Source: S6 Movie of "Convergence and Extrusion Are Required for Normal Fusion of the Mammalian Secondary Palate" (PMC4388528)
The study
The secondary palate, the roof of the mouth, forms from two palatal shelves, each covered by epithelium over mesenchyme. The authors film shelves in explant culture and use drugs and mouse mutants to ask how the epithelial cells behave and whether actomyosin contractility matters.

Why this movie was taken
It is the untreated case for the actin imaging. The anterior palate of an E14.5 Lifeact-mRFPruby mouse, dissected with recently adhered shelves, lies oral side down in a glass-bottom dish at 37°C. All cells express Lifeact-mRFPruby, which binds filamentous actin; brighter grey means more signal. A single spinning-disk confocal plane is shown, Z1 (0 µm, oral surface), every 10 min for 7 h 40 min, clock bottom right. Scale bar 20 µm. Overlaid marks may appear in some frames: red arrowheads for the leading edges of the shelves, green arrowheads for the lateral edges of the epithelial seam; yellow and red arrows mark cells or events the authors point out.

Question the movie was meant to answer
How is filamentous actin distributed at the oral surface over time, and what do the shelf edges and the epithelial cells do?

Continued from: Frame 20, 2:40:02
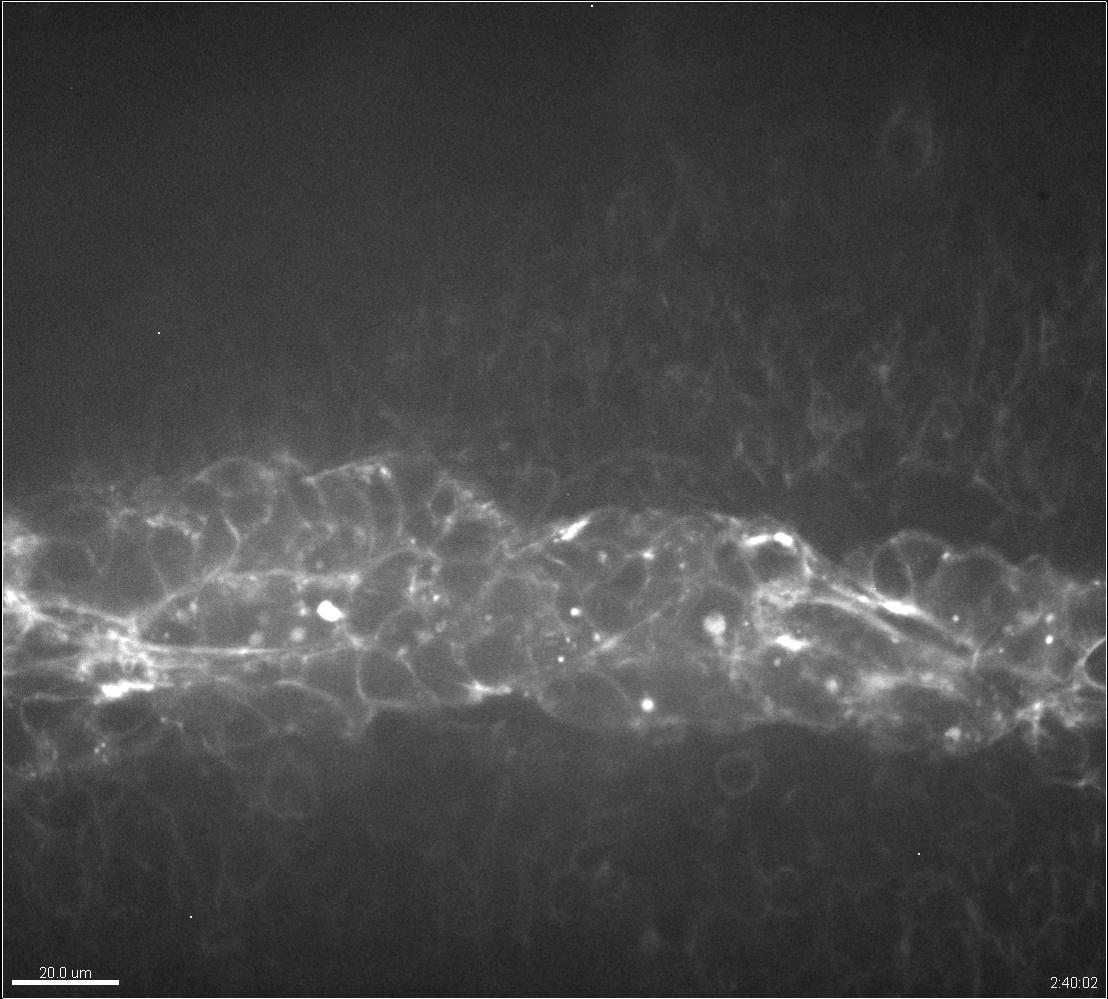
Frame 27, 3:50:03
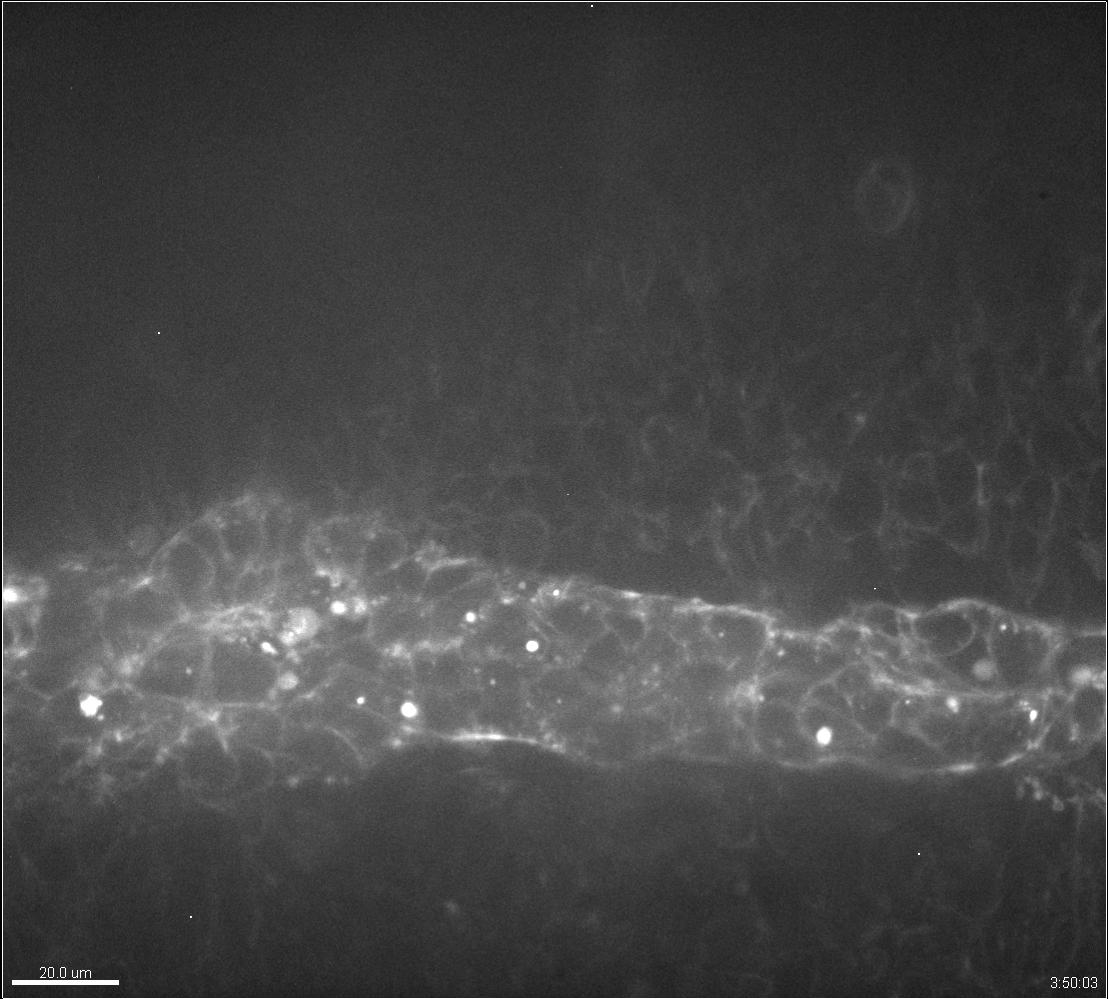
The epithelial band is narrowing again after its slow phase, mainly through the centre and toward one end. Its lateral borders close from about 40 to 31 µm where it was broad, while the opposite end stays about 54 µm wide. Both shelves drift the same way, but one border travels further. The band 5 µm deeper in this explant also narrows over the same period, by about 5 µm centrally, so much of the narrowing is real convergence, although a remaining change of depth may add to it. Cells may be intercalating, being shed orally, or moving out of the plane.

The long midline bundles loosen after 3:10 and have largely gone by 3:40, while F-actin becomes smoother along the lateral borders. A short focus on one border lengthens into an arc, and the other border gains a nearly continuous line by 3:30. Tension may therefore be shifting to the epithelium–mesenchyme boundary, where other live imaging of this seam finds pulsatile, F-actin-rich activity attributed to actomyosin (PMC9188751).

At the wide end, narrow marginal cells fan around debris from 3:00 to 3:40, perhaps a rosette closing around an extruding cell. That debris fragments by 3:50, whereas another compact body persists inside a rounded profile, so clearance remains uneven.

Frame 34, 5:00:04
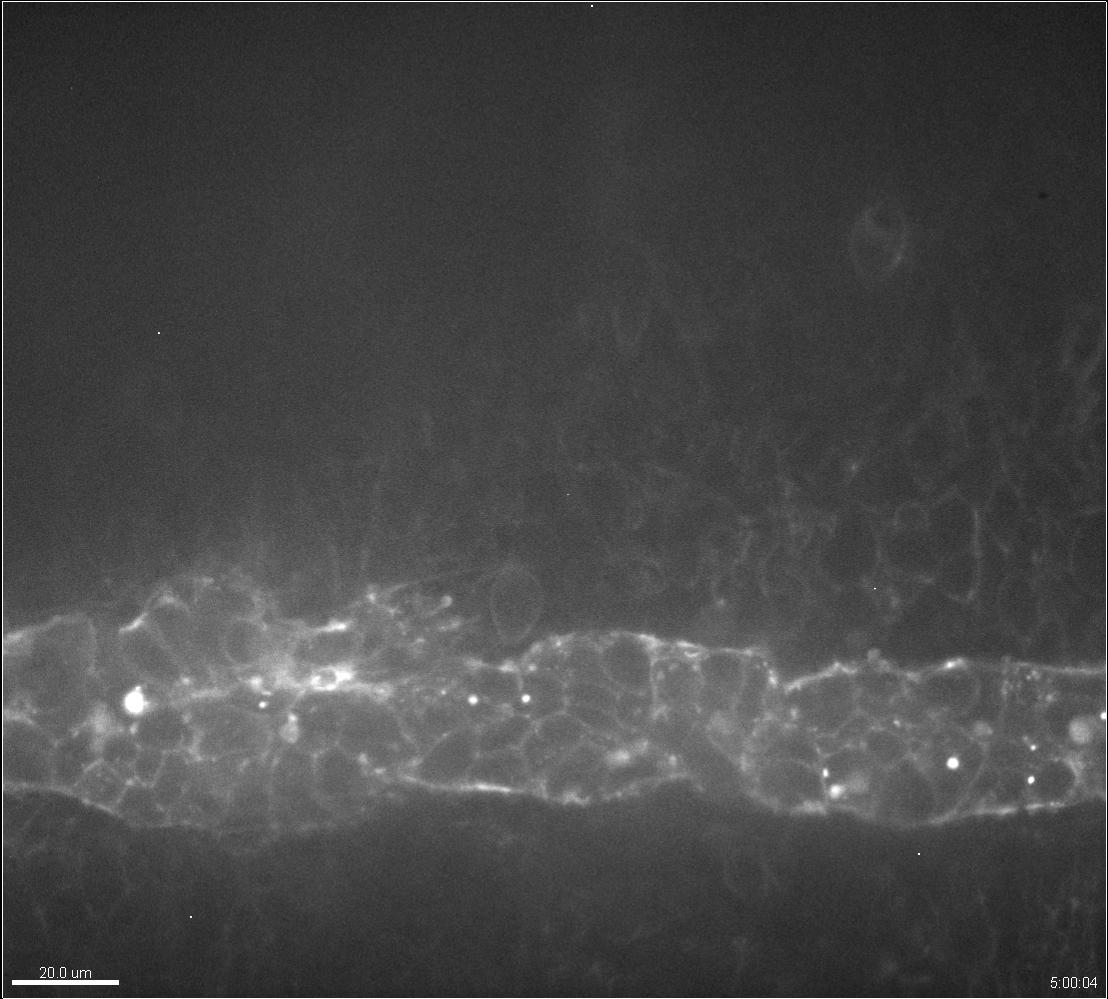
The epithelial band keeps narrowing, now mostly at its wide end, where the lateral borders close from about 56 to 48 µm. Both shelves drift roughly 8 µm together, but one border travels further. The central band thins only slightly, to about 26–29 µm.

Near the midline of the wide end, a rounded, granular profile lies among debris at 4:00–4:10. An intensely labelled, lobed cluster fills that site by 4:30, spreads along the seam at 4:40 and shrinks by 5:00 to a small ring between bundles. A dying cell being squeezed out, with neighbours contracting around it, would explain this sequence, but a single plane cannot confirm extrusion.

The marginal fans have opened by 4:30 into polygonal cells behind a smoother border, and the oblique bundles at the opposite end disperse too, strengthening the case for boundary tension. By 5:00 the band looks scalloped, with rounded cell groups flanking a notch; cells there may be separating or leaving the plane, and no complete break is visible.

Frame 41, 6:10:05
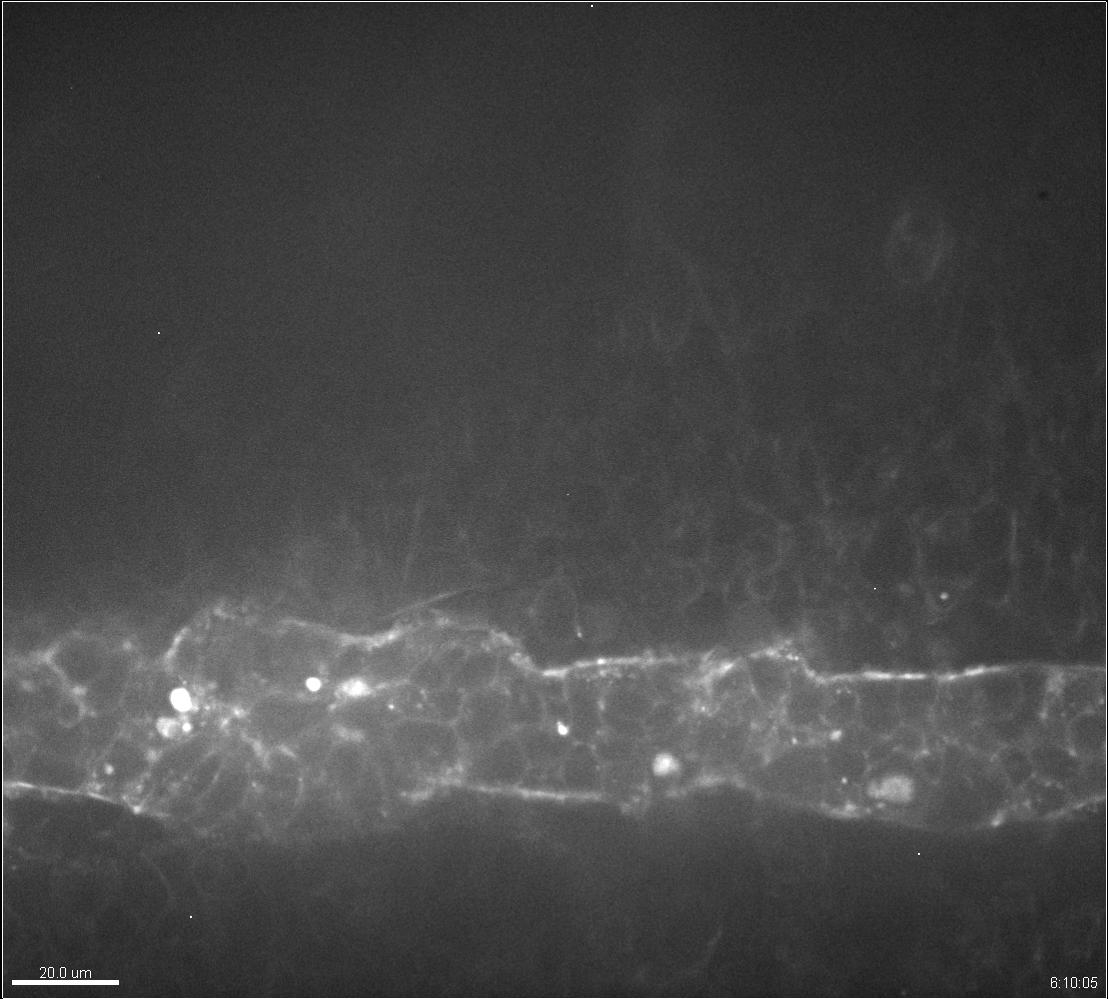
The epithelial band keeps narrowing while F-actin concentrates along its lateral borders. From 5:00 to 6:10 the wide end narrows from about 47 to 40 µm and part of the centre from about 30 to 25 µm, mostly because one border moves inward; the opposite end hardly changes. The tissue also drifts about 7 µm along the seam, so I compared matching landmarks.

On the advancing border, a broken, scalloped edge becomes a long, straight F-actin line beyond the notch by 5:30. Further stretches smooth out near the centre and wide end by 5:50–6:10, as boundary tension would predict. The notch survives as a step without splitting the band at this level. In the companion movie 20 µm deeper, by contrast, the seam has opened a gap beneath the centre by about 6:00, with smooth F-actin lines around the parting pieces, so break-up begins deeper while this level stays joined.

At the wide end the midline bundle breaks into foci after 5:20, and by 6:10 marginal cells fan toward persistent debris, so rosette-like remodelling recurs. A diffuse central patch compacts into an intense, lobed body by 5:50, probably another dying cell; its extrusion is not seen.

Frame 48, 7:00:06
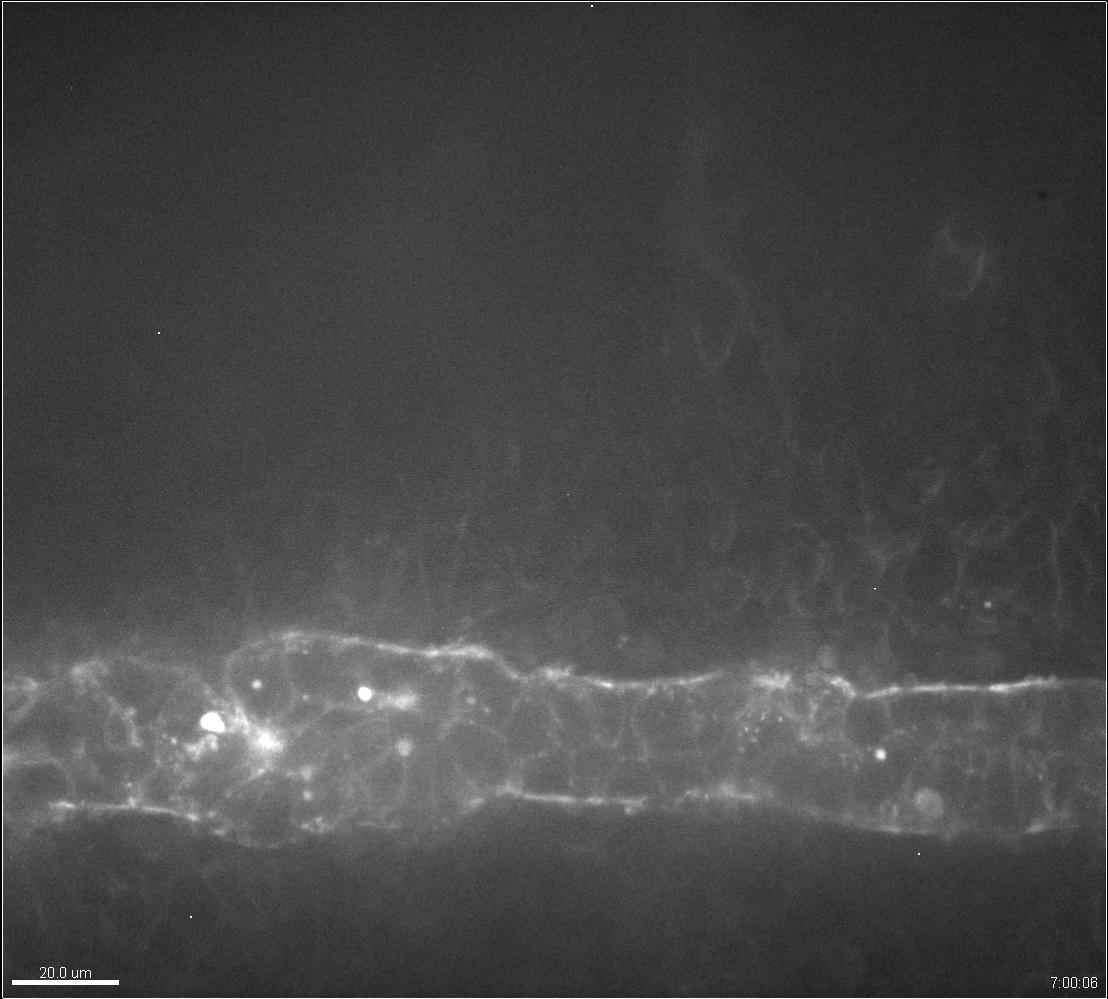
Epithelial cells at the wide end complete the clearest cycle of rosette-like remodelling so far, this time around an F-actin ring. The marginal fan converging there at 6:10 gains dense actin bars beside the debris by 6:20–6:30. By 6:40 these form a ring about 7 µm across, marked by the authors, and by 6:50–7:00 it has collapsed into a dense focus with strands radiating into neighbouring cells. In the companion movie 5 µm deeper, an F-actin star forms at the same place at 6:20 and becomes an intensely labelled, lobed mass directly beneath the ring by 6:40. The ring therefore probably closes over a contracting or dying cell that is being extruded, though apical constriction could look similar. No bright body lay there at 6:10, and the older debris sits to one side, so the cell need not have fragmented before its neighbours contracted.

Allowing for shared drift, the band narrows only about 2–3 µm, mainly as one border moves inward and its actin smooths into a long arc, as tension predicts. Removing cells could contribute to that narrowing. Elsewhere, one bright body fades away and another becomes round and diffuse, so debris is being degraded or leaving the plane.

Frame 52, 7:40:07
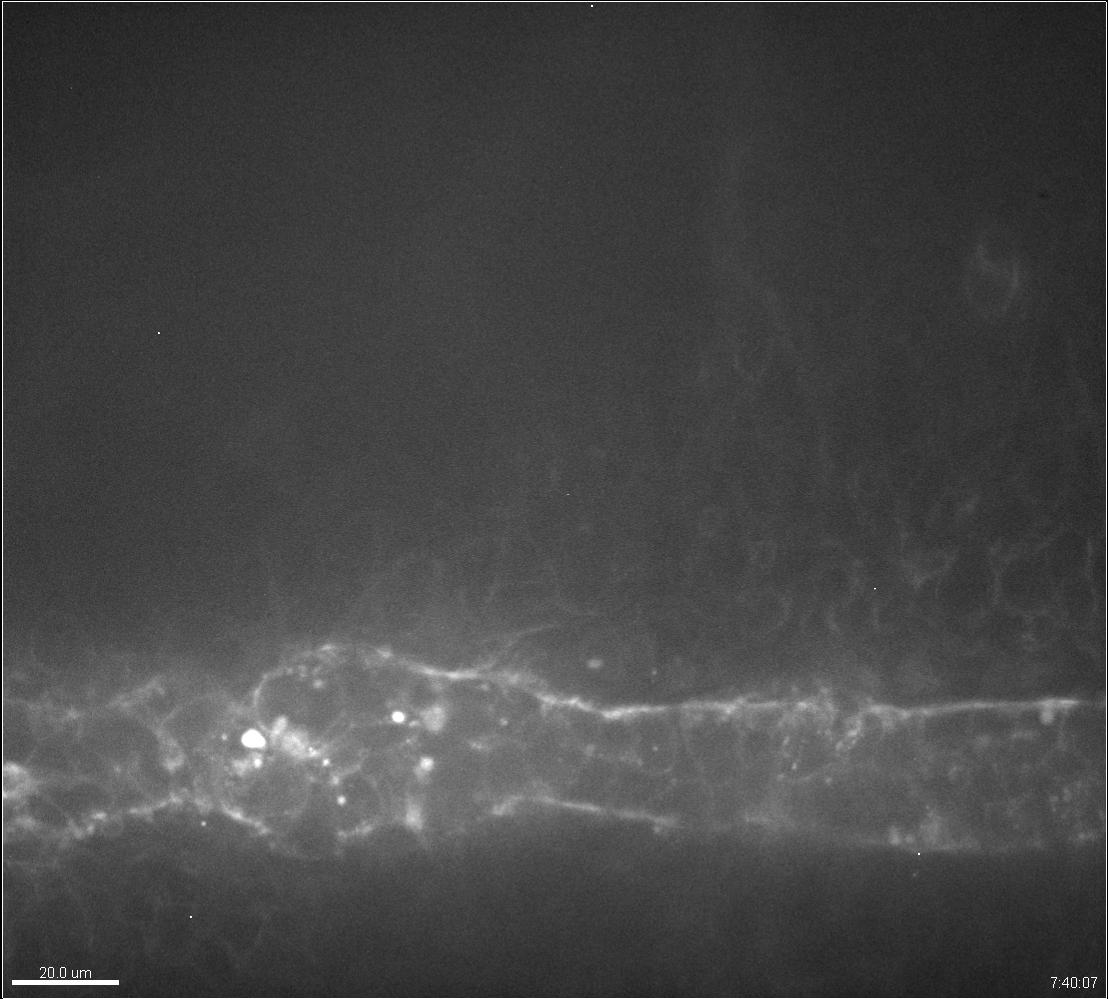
The epithelial band ends the recording narrowed but unbroken at this level, with its narrowing now local. After allowing for a shared drift of about 7 µm, one border beside the debris-filled wide end changes from nearly straight to an inward arch, pinching off about 5 µm there. The centre narrows by about 1 µm at most and the wide end hardly at all, leaving a rounded bulge beside a neck. The neck has not separated, whereas in the companion movie 20 µm deeper the seam now lies in separate, actin-bordered islands, so the deeper seam parts first.

F-actin on the opposite border joins into a long, almost straight line by 7:30–7:40, again consistent with boundary tension. The focus left by the ring loosens by 7:20, and a clump of lobed bodies occupies its site by 7:40; 5 µm below, the bright mass rounds into a compact ball, as a dying cell would. Near the neck, an actin-outlined loop about 4 by 8 µm appears at 7:10 and shrinks by 7:40, possibly another constricting cell. A large, diffuse body elsewhere becomes granular, so debris breakdown continues, though a completed expulsion is still not seen.

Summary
The palatal shelves join through their epithelia, which must then leave so the mesenchyme can become continuous. At 0:00 the shelf edges lie about 70–95 µm apart at this plane, each carrying a multicellular F-actin cable. By 1:00 the cables are about 32 µm apart on the better-defined side, with epithelial cells between them. Companion planes of the same explant show that this is mostly the explant moving orally, about 20 µm in the first hour or so: the same cells and mesenchyme appear 5 µm deeper some 10–20 min earlier, and edges followed within one tissue level close by only about 1 µm. Fragmentation of the cable from about 1:20 is likewise largely a change of depth. From about 1:40, F-actin foci, fans and bundles form and disperse within tens of minutes. From about 3:00 the band narrows, unevenly, as F-actin concentrates along its lateral borders. A ring forms at 6:40 and collapses by 7:00 over an intensely labelled mass, probably an extrusion. Bright debris comes and goes throughout, consistent with cell death. At 7:40 the narrowed band is unbroken here, although 20 µm deeper the seam has broken into islands. Neither myosin nor tension was measured.

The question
The movie answers the question partly. It shows where F-actin lies: cables along the leading edges (0:00–1:10), foci, fans and midline bundles (mainly 1:30–3:10), then smoother lines along the lateral borders (3:30–7:40). The edges approach early at the fixed plane, but that cannot be read as shelf closure because the plane samples ever deeper levels of the cleft. After the first hour it cuts seam interior rather than the original oral surface. Later narrowing is better supported: part of the centre goes from about 40 to 31 µm between 2:40 and 3:50, and the level 5 µm deeper narrows too. Epithelial cells gather into rosette-like fans and form a collapsing ring (6:10–7:00). A companion explant given blebbistatin lacks straight edge cables and stays wide, which points to myosin II, but its geometry differs. This movie does not show whether actin drives closure, or how much of the seam leaves by extrusion, migration or death.

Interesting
1. F-actin goes from the leading edges to the lateral borders. Contractile tension may move from drawing the shelves together to squeezing the seam from its mesenchymal side; other live imaging of this seam finds pulsatile activity, attributed to actomyosin, at the epithelial–mesenchymal interface (PMC9188751). I am fairly sure of the border enrichment after 3:30, less of a true shift, since depth changes early. Laser cuts at each border, with myosin imaging in depth-corrected z-stacks, would test it.

2. The 6:40 ring forms beside old debris, over a cell that showed no bright body at 6:10. Neighbours might therefore contract before the cell fragments. I have low confidence that death follows extrusion: losing BAX and BAK abolishes extrusion in this seam, so most extruded cells are apoptotic (PMC9188751). Mosaic membrane labelling with a live caspase reporter, in three dimensions, would give the order.

3. Bright bodies inside rounded profiles become granular and dim at different times. Epithelial neighbours may engulf and digest dying cells, an alternative to extrusion. I have moderate confidence in breakdown, low in engulfment. Mosaic labelling, a pH-sensitive phagosome dye and phagocytosis inhibitors would test it.

